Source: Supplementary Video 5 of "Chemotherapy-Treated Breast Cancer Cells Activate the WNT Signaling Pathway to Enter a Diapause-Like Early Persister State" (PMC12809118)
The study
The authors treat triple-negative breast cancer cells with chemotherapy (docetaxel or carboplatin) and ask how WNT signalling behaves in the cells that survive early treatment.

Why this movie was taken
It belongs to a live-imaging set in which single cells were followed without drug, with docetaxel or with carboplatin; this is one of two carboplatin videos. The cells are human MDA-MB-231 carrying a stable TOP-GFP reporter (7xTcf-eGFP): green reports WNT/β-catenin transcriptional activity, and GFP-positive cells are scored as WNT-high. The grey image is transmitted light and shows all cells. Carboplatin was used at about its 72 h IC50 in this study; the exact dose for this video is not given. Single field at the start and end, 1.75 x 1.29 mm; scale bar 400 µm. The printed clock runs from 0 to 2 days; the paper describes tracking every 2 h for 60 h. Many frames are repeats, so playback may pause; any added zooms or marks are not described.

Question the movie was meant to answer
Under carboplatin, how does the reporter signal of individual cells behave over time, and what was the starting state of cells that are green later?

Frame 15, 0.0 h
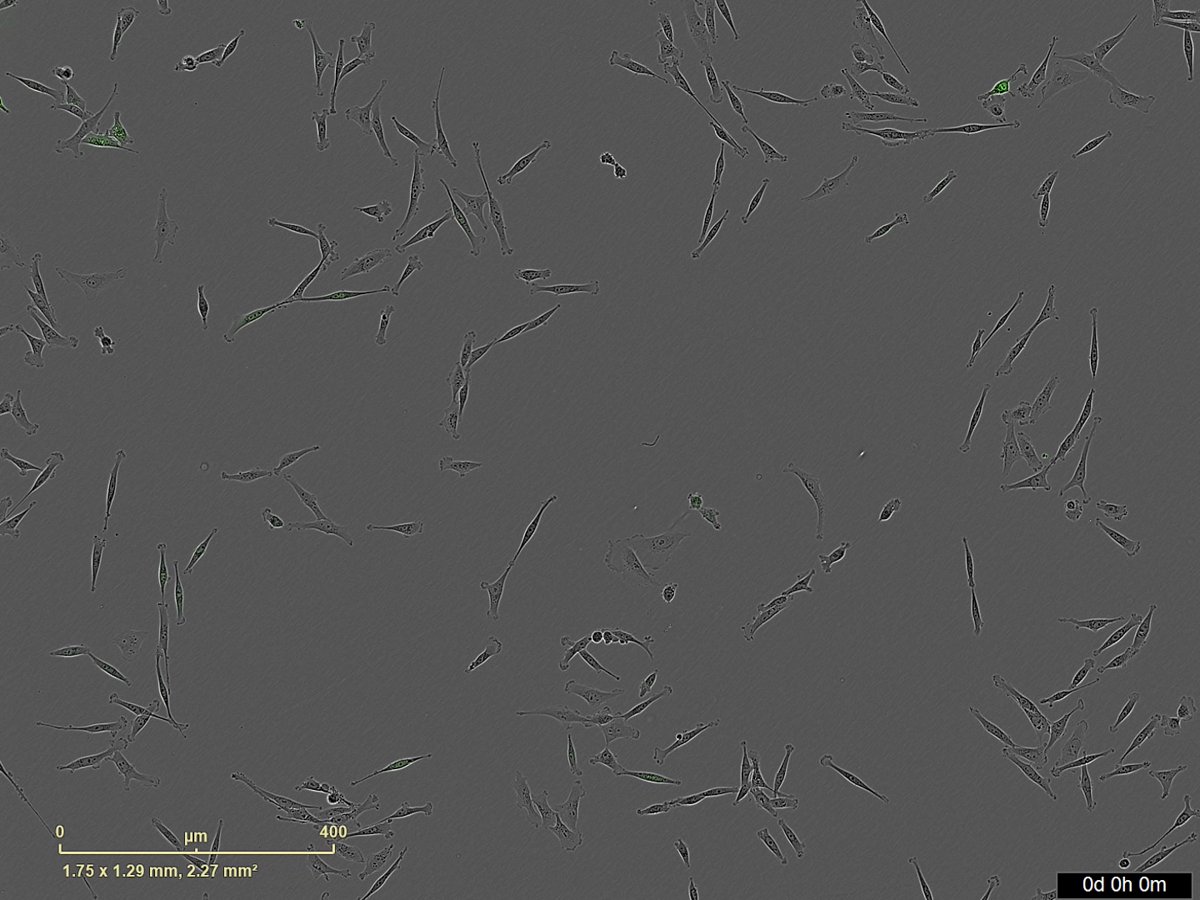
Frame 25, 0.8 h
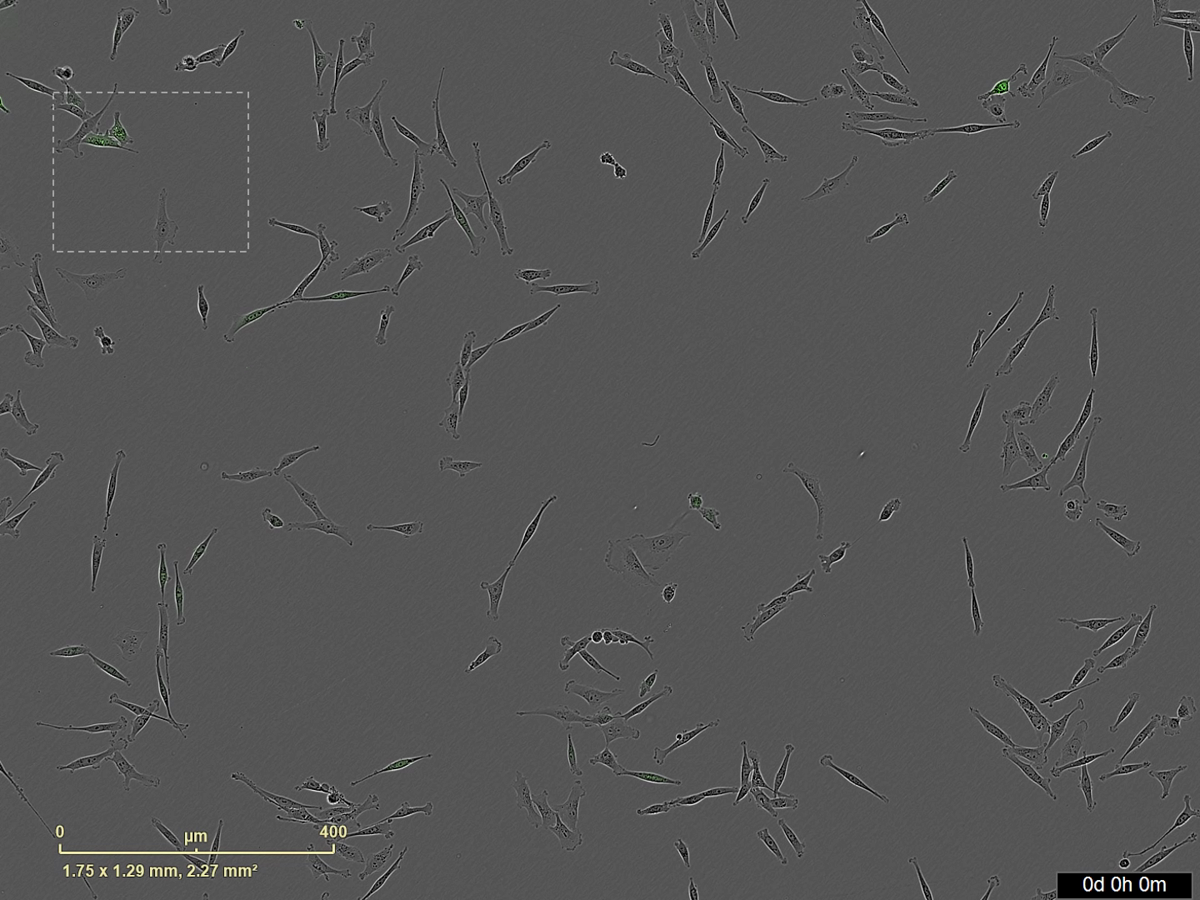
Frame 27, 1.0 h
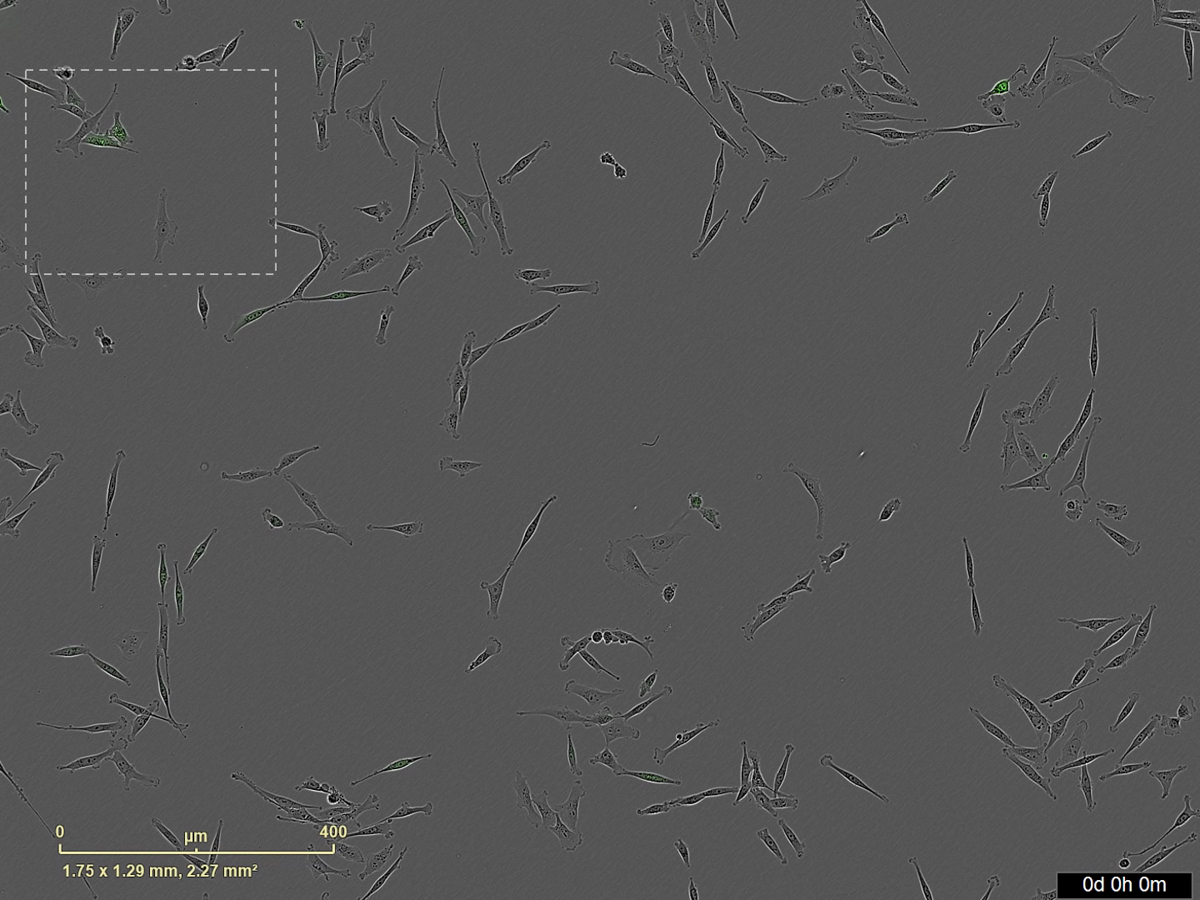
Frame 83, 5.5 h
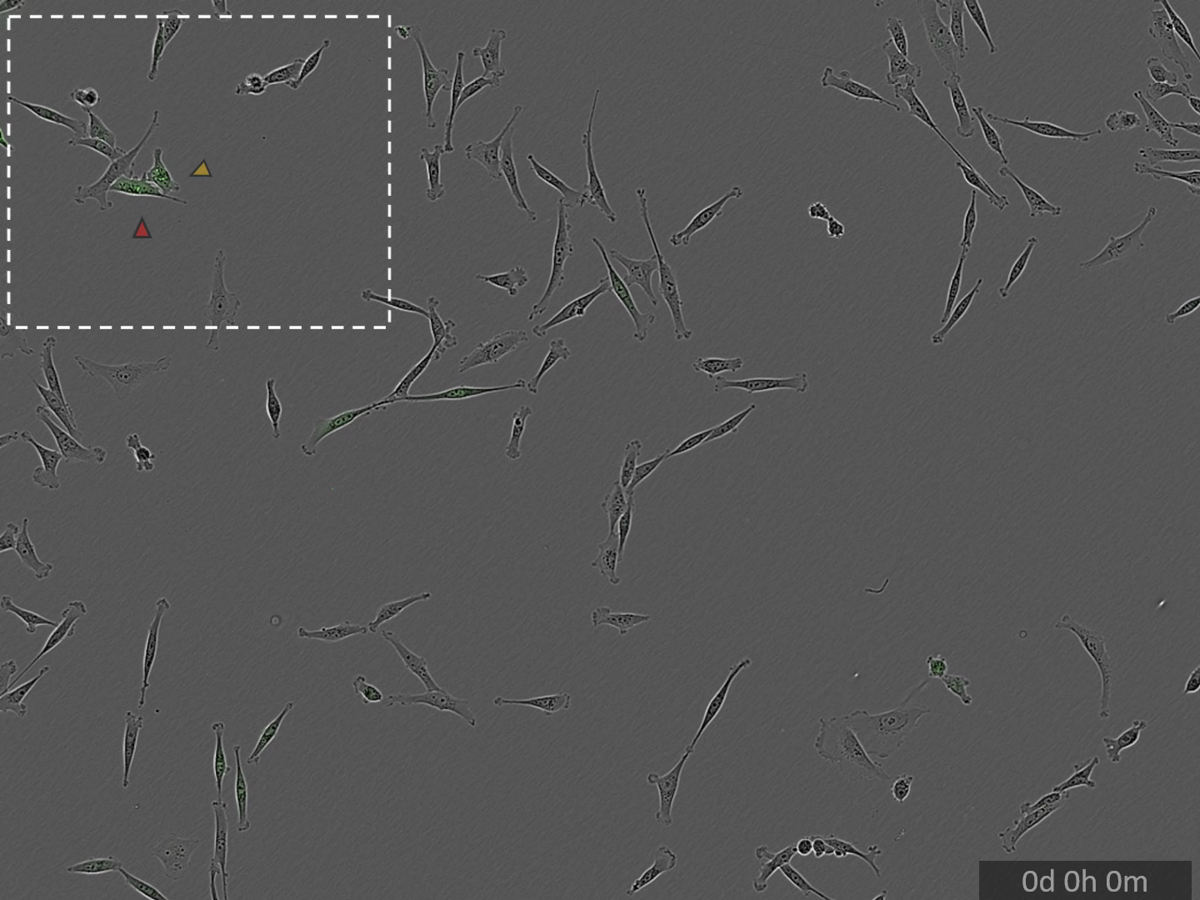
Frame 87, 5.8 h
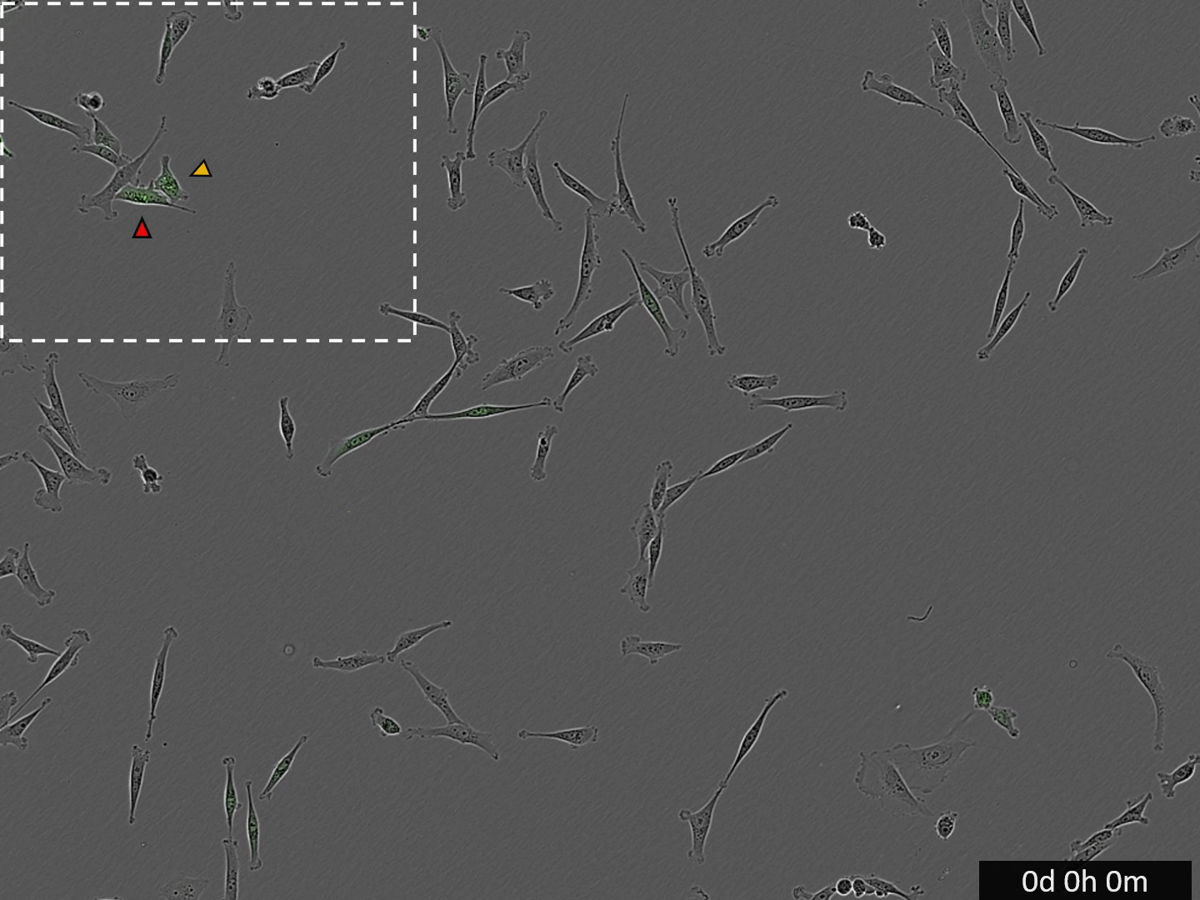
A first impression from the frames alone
Two adjoining reporter-positive cells, possibly sisters, meet opposite fates: one divides and its daughters survive, the other stays round about 18 h and fragments. Seen: both are positive at the start. One rounds at about 18 h with a dark metaphase-like bar. By 20-22 h a flat, dimmer positive patch occupies its place and later resolves into two weakly positive cells, and weakly positive spread cells are still there near 48 h. Its neighbour rounds within about 2 h of it, stays round until about 38 h and breaks into GFP-containing blebs by 40 h. Inference: cells matched for WNT state, location and dose diverged at mitotic entry, so something other than reporter level, such as damage load or replication timing, decided the outcome. A division also halves stable GFP, so survivors that divided may drop below a WNT-high cut-off.

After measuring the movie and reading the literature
Two neighbouring green cells meet different ends
In one pair of neighbouring, weakly glowing breast cancer cells under carboplatin, one probably divided into two cells still present at two days while the other rounded up and broke apart after 16 to 22 hours, but the movie lacks the frame needed to see the division or to check which cell was which.

What cannot be tested comes first. The clock jumps from 18 to 22 h at a hard cut, exactly when one cell must divide and the other must round. Division, timing and identity across the gap are therefore inferred, and in a single pair.

What is seen is clear. Two weakly WNT-reporting cells lie end to end and stay spread to 16 h. At 18 h the left one is a sphere and the right one is still spread. At 22 h a green sphere sits near the right cell's place and a flat green patch near the left cell's. The patch becomes two cells with separate nuclei by 24-28 h, both still present in the last frames. The sphere stays round from 22 to 38 h and is a cluster of green blebs at 40 h.

The simplest reading is that the left cell divided and the right one died. It needs shifts of about 10 and 20 px, against about 70 and 75-80 px for a swap. Two measurements go against it. At 22 h the GFP sums fit a swap slightly better (both up 1.14-fold, against 1.40 and 0.93 unswapped), although a static speck shows display gain is unsteady there. And the sphere later jumps 50-59 px in two hours. I put the original assignment at about 0.7.

The proposed cause is untested. The second cell was not seen entering mitosis, no chromosome plate shows during its 16 hours as a sphere, and mitotic deaths under cisplatin averaged about two hours in another line. The cells were not matched: reporter rose about 1.6-fold in one and 2.7-fold in the other by 18 h. One pair can neither implicate nor clear WNT level, and nothing shows they are sisters.

A divergent pair was not searched for elsewhere. One long-lived green sphere occurs in the other carboplatin movie, but one untreated green cell is also compact for hours. My automatic counts were unreliable and give no clear carboplatin effect.

The parts of the paper I examined, including Fig. 4 and Fig. S5, do not report this pair. Tracing backwards from cells green at 60 h cannot see green cells that die earlier, a caution rather than a demonstrated bias. Mixed division and death under platinum is known, and about one in five sister pairs diverge. This is an ordinary example of known variability.

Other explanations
1. Swap across the cut: the 18 h sphere persists and dies; the right cell divides and moves left. For: missing frame, GFP ratios at 22 h, spheres can jump. Against: two coordinated shifts of 70-80 px plus rounding, division and respreading within 4 h. About 0.22.
2. The patch is one respread cell plus a neighbour that turned green. For: division unseen, negative cells beside it. Against: two nuclei in one GFP outline by 24 h and similar GFP in both cells from 32 h. About 0.08.
3. The sphere is a non-mitotic rounded cell that died late. For: no plate seen, 16 h or more round. Against: chromatin not labelled. About 0.5; it is compatible with the main identity reading but removes 'diverged at mitotic entry'.
4. WNT level does matter. For: the dying cell had the steeper reporter rise and about 22% more GFP at 18 h. Against: nothing; one pair cannot test it.

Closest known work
Nearest: PMC5029634 (opened), single-cell time-lapse of cisplatin-treated head and neck cancer cells. Same: some cells divide and survive while others die in interphase, in mitosis or after it. Differs: drug, cell line, no WNT reporter; mitotic deaths there averaged 126 min in mitosis, which by inference argues against simple mitotic death for a cell round 16 h or more.
PMC6299096 (opened): HCT116 under cisplatin; sisters shared fate about 80% of the time, about 53% expected by chance. Same: about one in five sister pairs diverge. Differs: known pedigrees, p53 reporter.
PMC10850087 and PMC8340846: abstracts only; sister-cell sequencing of resistance, and WNT activity in carboplatin-resistant TNBC.
Left as new: only that one such pair carries a WNT reporter under carboplatin.

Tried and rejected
- Template detector for round cells missed the known sphere as a long track; discarded.
- Ring detector found the sphere in 10 of 10 known frames but made many false tracks. A stricter version recovered it and gave tracks of 10 h or more in 4 of 25 (SV5), 9 of 91 (SV6), 15 of 169 (SV1) and 40 of 128 (SV3). Galleries for SV5, SV6 and SV1 show wrong links. Taken at face value, SV5 (16%), SV6 (10%) and SV1 (9%) give no clear carboplatin effect; the numbers are not used for a claim.
- A GFP+ round-object scan broke the one long SV6 sphere into short tracks, so its short durations in SV2 are weak evidence.
- GFP conservation to decide which cell divided: not decisive; at 22 h it leans to the swap.
- Display gain as cause of the 12-16 h GFP rise: rejected by the static speck.

